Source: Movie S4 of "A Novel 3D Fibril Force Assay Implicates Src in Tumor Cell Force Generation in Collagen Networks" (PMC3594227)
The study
The authors built an assay that measures forces from cells in a 3D fibrillar collagen gel lying on a soft polyacrylamide gel. They compare MDA-MB-231 human breast cancer cells stably expressing GFP-tagged wild-type Src or GFP-tagged constitutively active Src.

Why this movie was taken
It is an example recording of one live GFP-wild-type-Src cell. Green is GFP-Src; magenta is fluorescently labelled rat tail collagen I; the small bright dots are 0.5 µm tracer beads in the polyacrylamide (called blue or cyan in the paper, near white here). Panels are maximum intensity projections of a spinning disk stack: XY (large), XZ (below) and YZ (right). In the side views the bead line marks the top of the polyacrylamide. Scale bar 50 µm. No clock is printed; the methods give one stack every 20 min for 8 h, 1 µm z-steps, but 29 frames do not match this exactly. No green cell is visible in the first frame; the paper does not say why.

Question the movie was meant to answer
How do the cell's shape and position, the collagen and the beads behave over time?

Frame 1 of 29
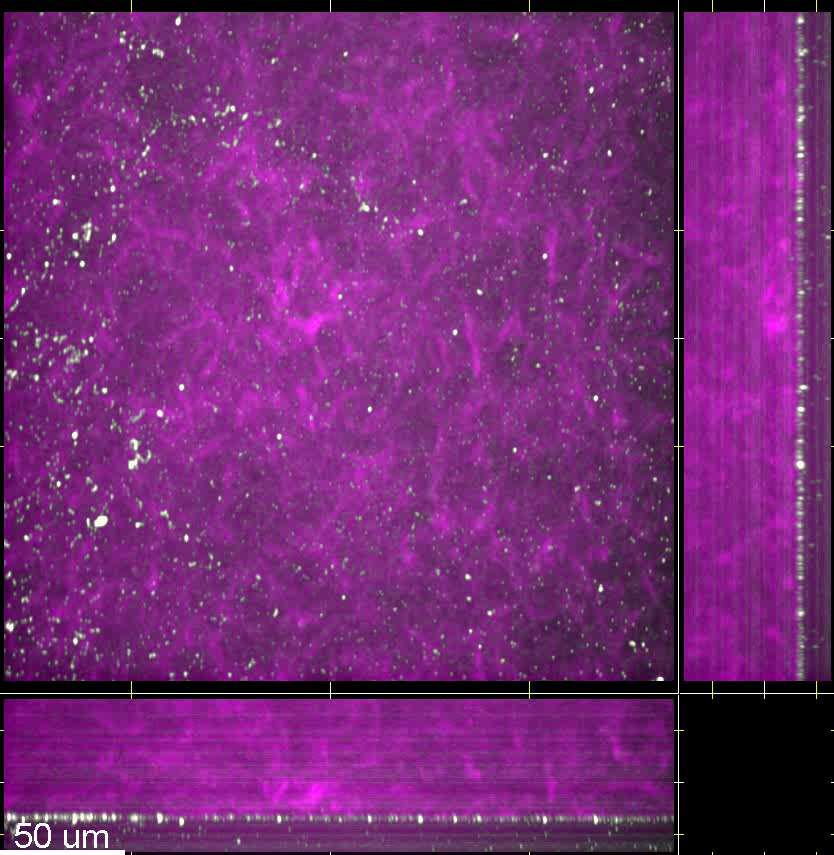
The system is a breast cancer cell's traction machinery coupled to two stacked materials: a fibrillar collagen I network and the soft polyacrylamide beneath it. In 3D collagen, MDA-MB-231 cells typically grip fibrils through integrin adhesions, and actomyosin pulls on them. Src, a tyrosine kinase, tunes how those adhesions form and turn over and how protrusions extend. Fibrils should carry some of this pull down to the polyacrylamide, where embedded tracer beads would shift. The assay therefore asks whether a cell within the collagen can strain the elastic layer below, and how its shape and the matrix change meanwhile.

At this point the collagen forms a dense mesh of short, mostly randomly oriented fibrils, and the beads lie in a nearly straight line in both side views, so the polyacrylamide surface is flat at this resolution. No GFP-Src cell is visible, so its shape cannot be judged. One collagen patch near the centre is brighter, with short strands around a dimmer gap, and the side views place it roughly 10 µm above the beads. A cell already there may have gathered these fibrils, but uneven collagen assembly could look the same. A single frame cannot show displacement, so it gives no measure of force yet.

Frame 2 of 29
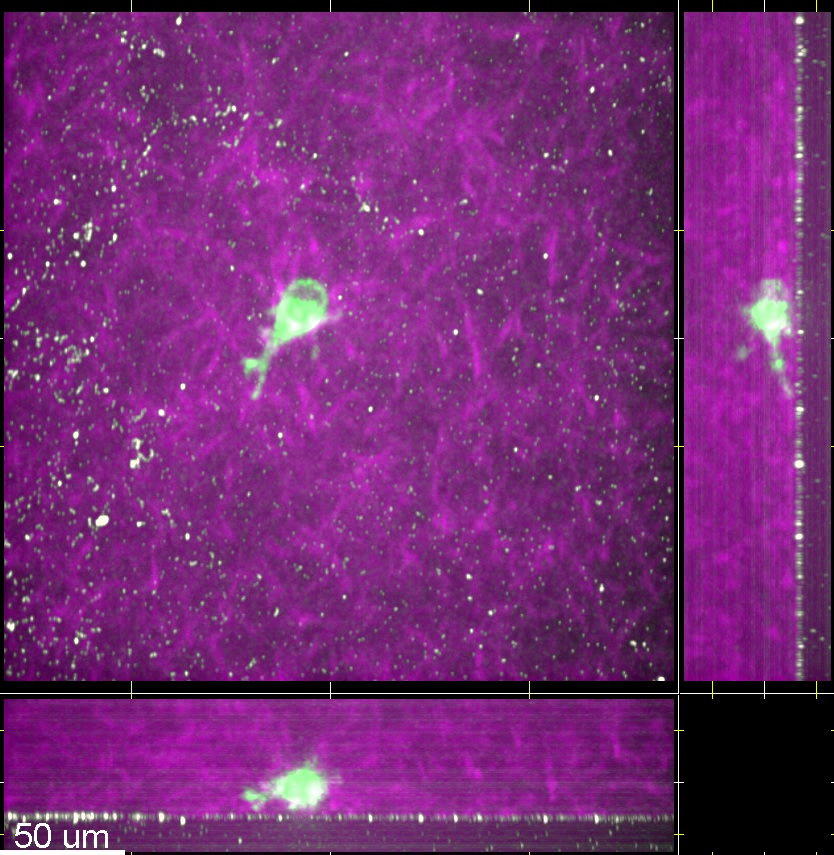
The cell is already polarised and pulling on its surroundings. A rounded body tapers into a process about 30 µm long that splits near its end, slopes down toward the polyacrylamide and ends a few micrometres above the bead layer. Relative to the first frame and after removing common drift, beads under and beyond this process lie about 0.5 µm closer to the cell, while distant beads hardly differ. Collagen fibrils therefore probably carry actomyosin tension from the process down into the elastic layer. A faint GFP spot higher in the gel may belong to a second, thin protrusion.

The body fills the gap in the bright collagen patch seen earlier, so a cell had occupied that hollow before the first frame was taken. Because the layer was relaxed there, that frame is probably a reference with the cell gone or slack, rather than the same cell with its GFP unrecorded. Cells can deform collagen permanently within minutes (PMC6472805), so the hollow may be lasting remodelling.

GFP-Src outlines the rounded end, consistent with Src's known membrane anchoring, while the dim area inside could be the nucleus or a vacuole.

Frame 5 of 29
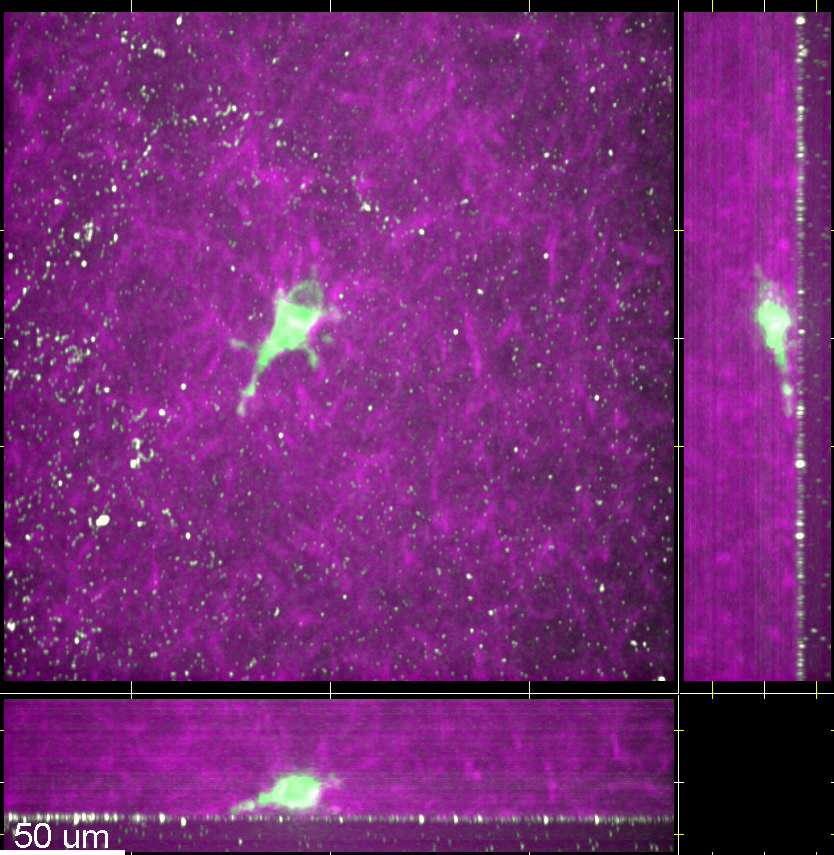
The cell is probing and tugging the collagen through repeated cycles of extension and retraction, and keeps the same axis throughout. The long process first collapsed to a blunt stub while thinner processes appeared elsewhere. It then regrew along nearly the same path with a swollen tip, and now reaches several micrometres beyond its earlier end, still sloping down toward the polyacrylamide. Collapse within about one interval suggests adhesion release and actomyosin retraction; regrowth probably uses actin assembly along fibrils or a track already opened. Src could promote this adhesion turnover, but one cell cannot show that.

The beads follow the cycle. Their average pull toward the cell beneath and beyond the process fell from about 0.5 to 0.1 µm when it collapsed and returned to 0.5 µm when it regrew, so the process is the main load path to the polyacrylamide here. Collagen beside the cell has also moved inward by a few tenths of a micrometre.

The GFP-rich cytoplasm has shifted toward the process by roughly 5 µm, while the dim compartment stays nearly in place at the fading rear. A lagging nucleus would fit, though a vacuole remains possible. New side branches show that other directions are still being tested.

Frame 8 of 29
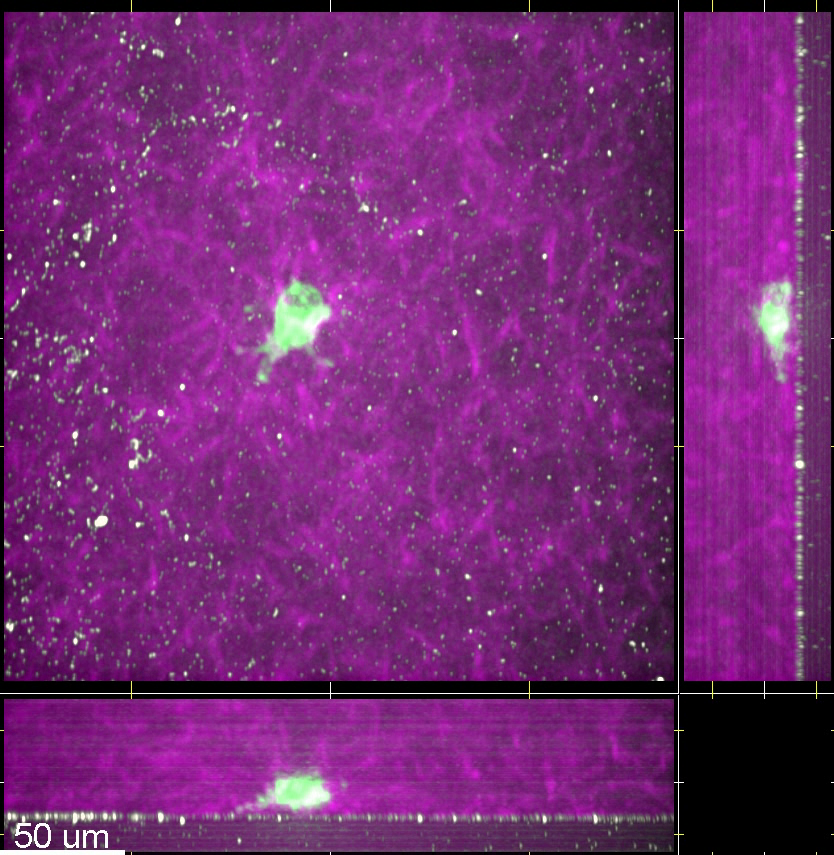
The cell has given up its dominant process and rounded up without moving away, and its grip on the polyacrylamide was redistributed rather than lost. The long process disappeared within one interval, and bead displacement beneath it fell from about 0.5 to 0.2 µm. At the same step, beads below the short process on the other side of that end were drawn about 0.5 µm toward the cell. The load therefore probably passed to that branch, whose tip was GFP-rich, before easing to about 0.3 µm as the cell rounded.

The opposite end briefly extended by roughly 10 µm, with a GFP-rich blob near its tip, then withdrew just as fast. Such rapid reversals probably reflect adhesions releasing before any one process wins; the blob could be a swollen tip or a shed fragment.

The earlier forward shift of cytoplasm did not become migration: GFP-Src again surrounds the dim compartment, and the body is back near its starting place. That compartment tapered with the brief extension, rounded again, and now appears split into several dim spots. This favours vacuoles over a single lagging nucleus, though a nucleus overlapped by membrane folds remains possible.

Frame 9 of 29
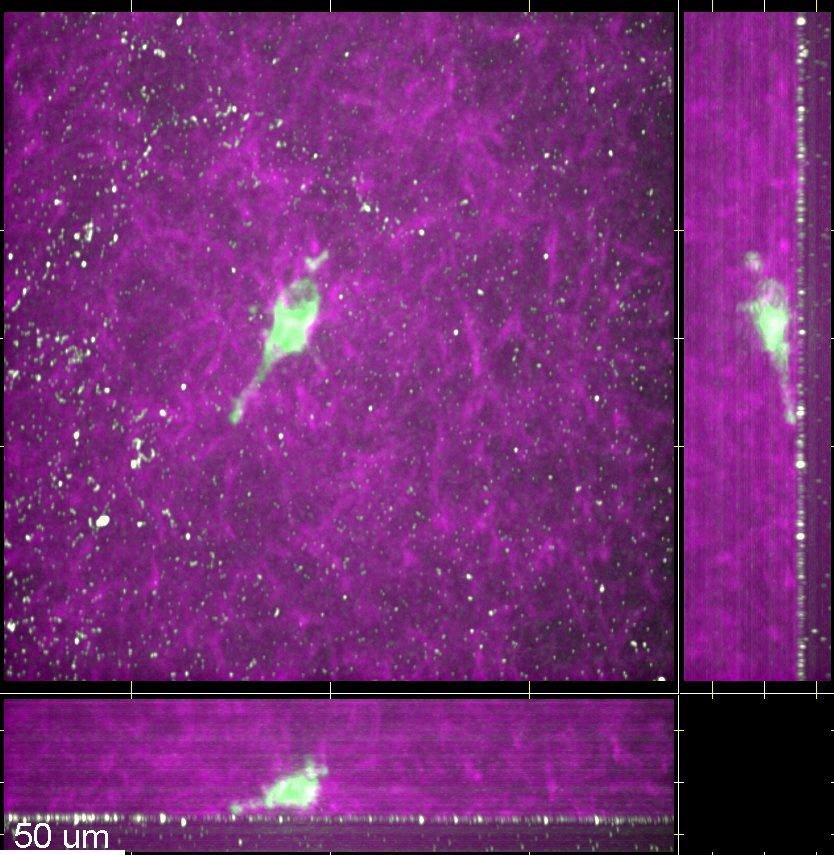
The cell has repolarised and re-engaged the polyacrylamide, so its rounding in the last interval was a pause rather than a lasting loss of the axis. One of its short branches has lengthened by roughly 20 µm into a single process with a GFP-rich tip, again sloping to within a few micrometres of the polyacrylamide. Average bead displacement toward the cell beneath and beyond that process has doubled, from about 0.25 to 0.5 µm. The new tip therefore must be attached and under tension, not merely extended. The competing side branches have withdrawn or faded, and the body has narrowed. Recovery this fast probably reflects actin-driven extension along fibrils or a track opened earlier, while contractility draws in the rest.

The opposite end carries a forked GFP-Src structure higher in the gel. It is probably a protrusion joined by a thin, dim neck, though a detached fragment is possible.

The dim compartment again looks like one mottled region at that end. This weakens the earlier case for vacuoles and leaves a nucleus overlapped by membrane folds plausible.

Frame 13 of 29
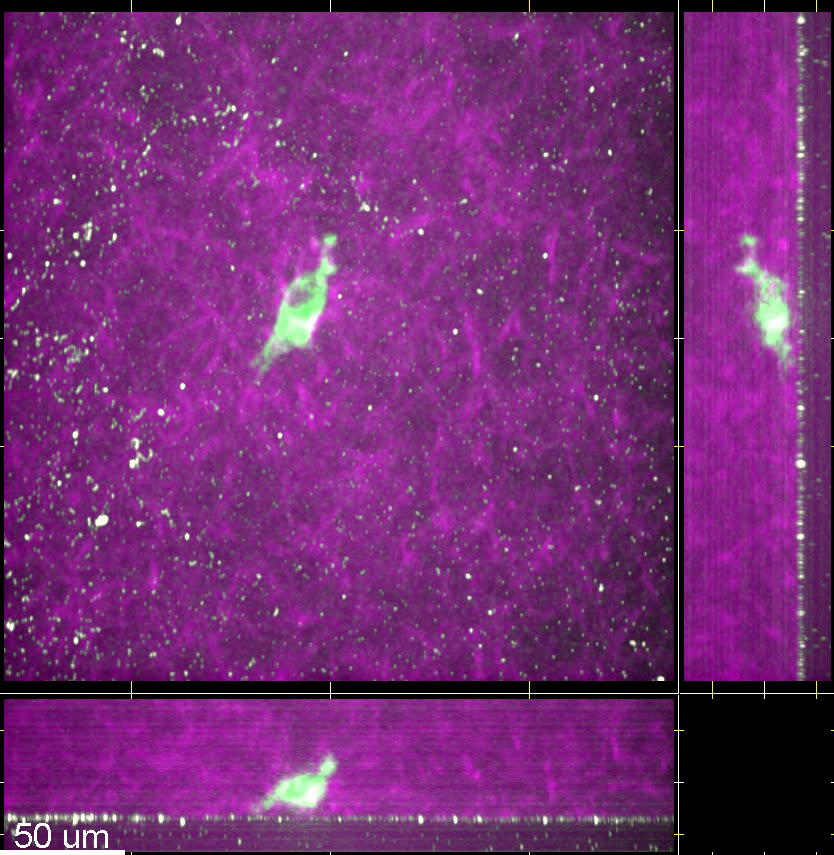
The cell has let go of the polyacrylamide and then partly re-engaged it, while its longest new protrusion grew at the opposite end. The downward process first thinned while its swollen tip stayed in place and the beads beneath and beyond it remained drawn in by about 0.4 µm, so it was still anchored. It then shortened by roughly 15 µm within one interval and bead displacement there fell below 0.1 µm, with nearby collagen relaxing outward by about 0.2 µm. Tip adhesions or fibril links probably released before actomyosin drew the process in. A faint, frayed extension followed, and displacement recovered to about 0.3 µm, so even this weaker process, or the body beside it, pulls.

Later the upper end lengthened by nearly 20 µm into a knobbly process rising into the gel. Its visible connection to the body makes a protrusion more likely than the detached fragment considered earlier. Beads beneath it show no added pull, as expected for a tip far above them. Retraction at one end may free actin or membrane for the other, but the delay does not prove a link.

The dim compartment persists as one oval and barely moves, favouring a nucleus and showing no net migration.

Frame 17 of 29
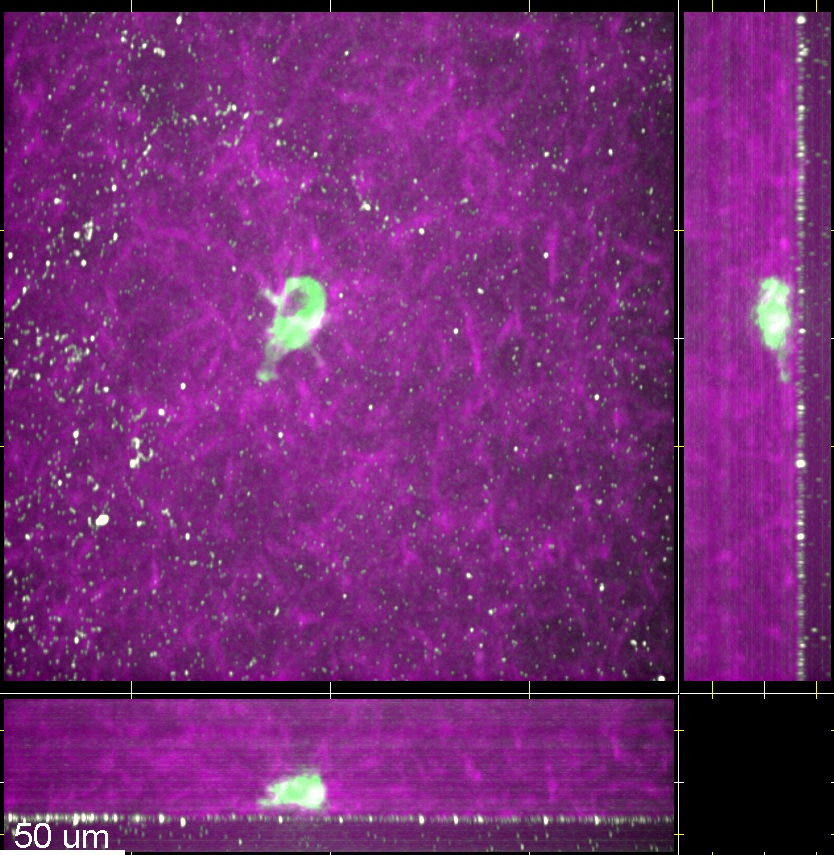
The cell has abandoned its upper protrusion and returned to pulling toward the polyacrylamide, so the switch noted earlier was transient. The upper process shortened by roughly 15 µm within one interval, lingered as a bud, and has now been absorbed into a smooth, rounded end. Meanwhile the lower process regrew by about 10 µm to a swollen tip within a few micrometres of the beads, and bead displacement there rose to nearly 0.4 µm. It then became a thin, sideways hook while that displacement dropped to about 0.1 µm. A slackened process whose tip had let go fits best, though a new branch along a differently oriented fibril could follow the same release. The process has ended short with a GFP-rich tip, and beads are again drawn in by about 0.2 µm.

Beads beside the flank stayed displaced throughout, so the cell kept pulling near its body while its tip slipped. A short process beside the dim compartment now tests another direction. Each extension probably depends on actin assembly, but its adhesions do not hold long enough for actomyosin to haul the body along.

The oval dim compartment stays nearly in place, again consistent with a nucleus.

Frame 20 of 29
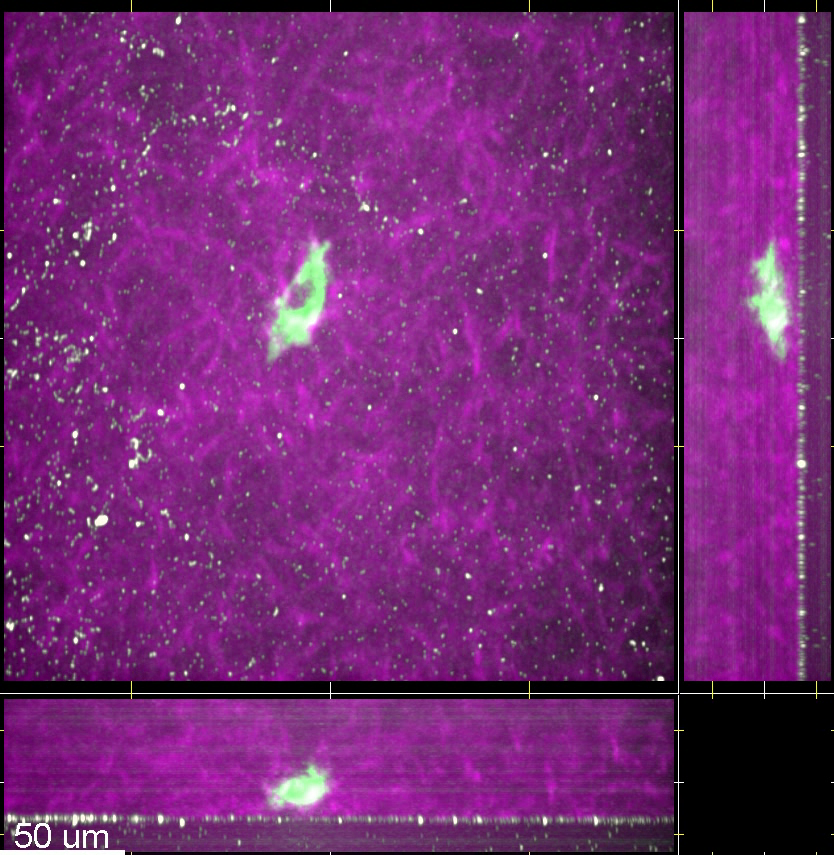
The cell has shifted its main extension back to the end farther from the polyacrylamide, but this time the body reshapes with it. The lower process and side process first shortened, and only then did a knobbly process emerge from the smooth opposite end. Over the next interval it broadened into a continuous taper, leaving that end roughly 15 µm farther out and the cell spindle-shaped. Actin assembly probably drove the outgrowth, with cytoplasm then flowing into it. The new tip lies beside a collagen strand that was already there, so the fibril may be guiding it or offering adhesion sites.

With the lower process short, average bead displacement beneath that end stays low, at 0.1 to 0.2 µm, and the outgrowth adds no clear pull on the beads. The lower end briefly frayed, with a small GFP-Src spot beside it, then shortened to a blunt taper. Beads just beyond the spot were drawn in more strongly while it was present and less after it vanished, so an attached branch tip is more likely than a shed fragment.

The dim compartment narrows along the cell axis yet barely moves, as a nucleus squeezed by a stretching cell might, so migration has not begun.

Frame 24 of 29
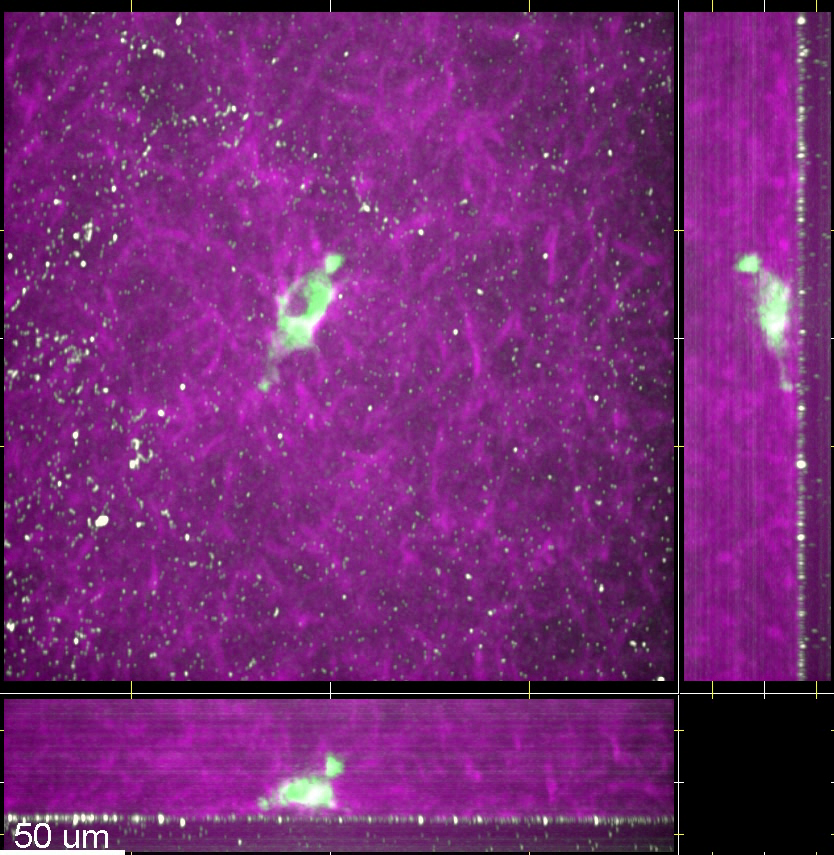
The cell has lost its spindle shape and now probes from both ends at once, so the broad upper taper was another transient extension. That end pulled in by roughly 12 µm within one interval, and average bead displacement toward the cell nearly doubled to about 0.3 µm, strongest near its flanks. Contraction of the body therefore probably loaded the polyacrylamide even as a protrusion withdrew. The end then put out a small bud and blunted again. It now carries a GFP-rich knob on a narrow neck, rising roughly 10 µm above the body. The knob could be a swollen protrusion tip or a pressure-driven bleb; stacks this far apart cannot follow the minute-scale growth and retraction typical of blebs. The new knob angles away from the collagen strand, weakening the case for guidance by that fibril.

The lower process flickered out and back, then regrew by roughly 12 µm to a bright tip near the polyacrylamide. It has held for two frames, and beads below it are drawn in by about 0.25 µm, so the tip is probably attached but pulls less than the longer processes did earlier.

The dim compartment rounded as the cell shortened, as a deformable nucleus would, and remains nearly in place.

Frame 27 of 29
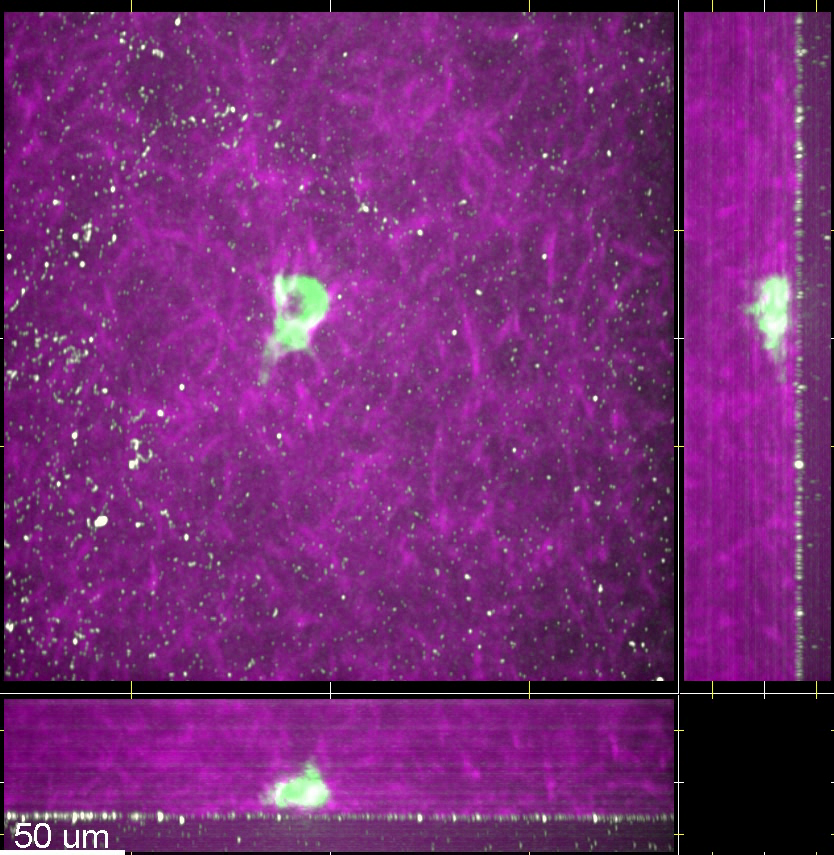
The cell has withdrawn its upper outgrowth, gathered that end into a broad, rounded body, and tightened its pull through the lower process. The high knob was lost within one interval, as a smaller bud appeared close to the polyacrylamide; that bud then vanished too. Such brief outgrowths fit blebs or weakly attached protrusions, still indistinguishable at this sampling.

The lower process kept nearly the same length but lost its GFP-rich tip. Beads beneath and beyond it were first drawn in by less than 0.2 µm and now by about 0.4 µm, and the inward displacement around the whole cell is the largest so far. The process must therefore still be anchored, while contraction of the rounding body probably raises tension along it without lengthening it. GFP-rich cytoplasm or membrane probably drained back from the tip.

The cell now raises a short lobe on the rounded end and a small peak toward the upper gel. The peak lies over the dim compartment, which again looks mottled, supporting a nucleus overlapped by membrane; it has barely moved, so the cell has not migrated.

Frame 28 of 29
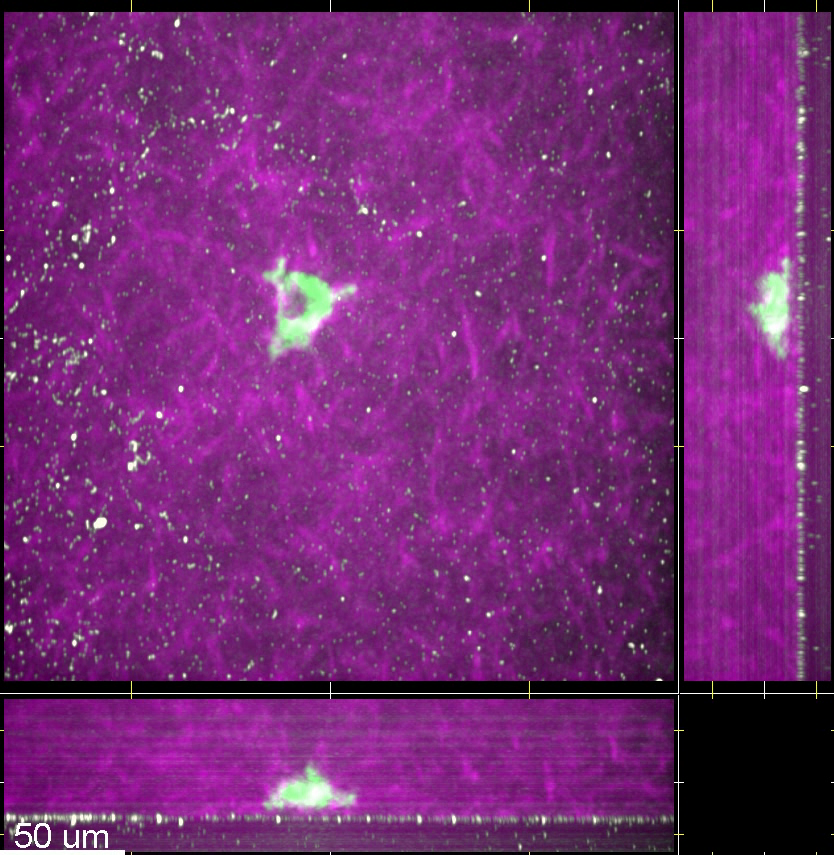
The cell has traded its single main process for a multipolar, roughly triangular shape, and released its strongest pull. The lower process, which had already lost its GFP-rich tip, has now shortened by roughly 10 µm to a blunt taper. Bead displacement beneath and beyond it fell from about 0.4 to 0.2 µm in the same interval, and collagen around the cell relaxed slightly outward. Its hold was therefore real but brief: adhesion or fibril links probably gave way under the tension just built up, and actomyosin finished the withdrawal.

Over the same interval the cell extended a short forked process where the lobe had appeared on its rounded end, and a thin one roughly 10 µm long from its flank. Both probably grew by actin assembly, and the fork may be sampling two fibril directions. Both slope to within about 5 to 8 µm of the polyacrylamide. Beads on the fork's side remain drawn in by about 0.3 µm, but those beyond the new flank process show no pull, so extension there has not yet loaded the layer. The small peak into the upper gel persists.

The dim compartment stays in place, so the cell redistributes its protrusions without migrating.

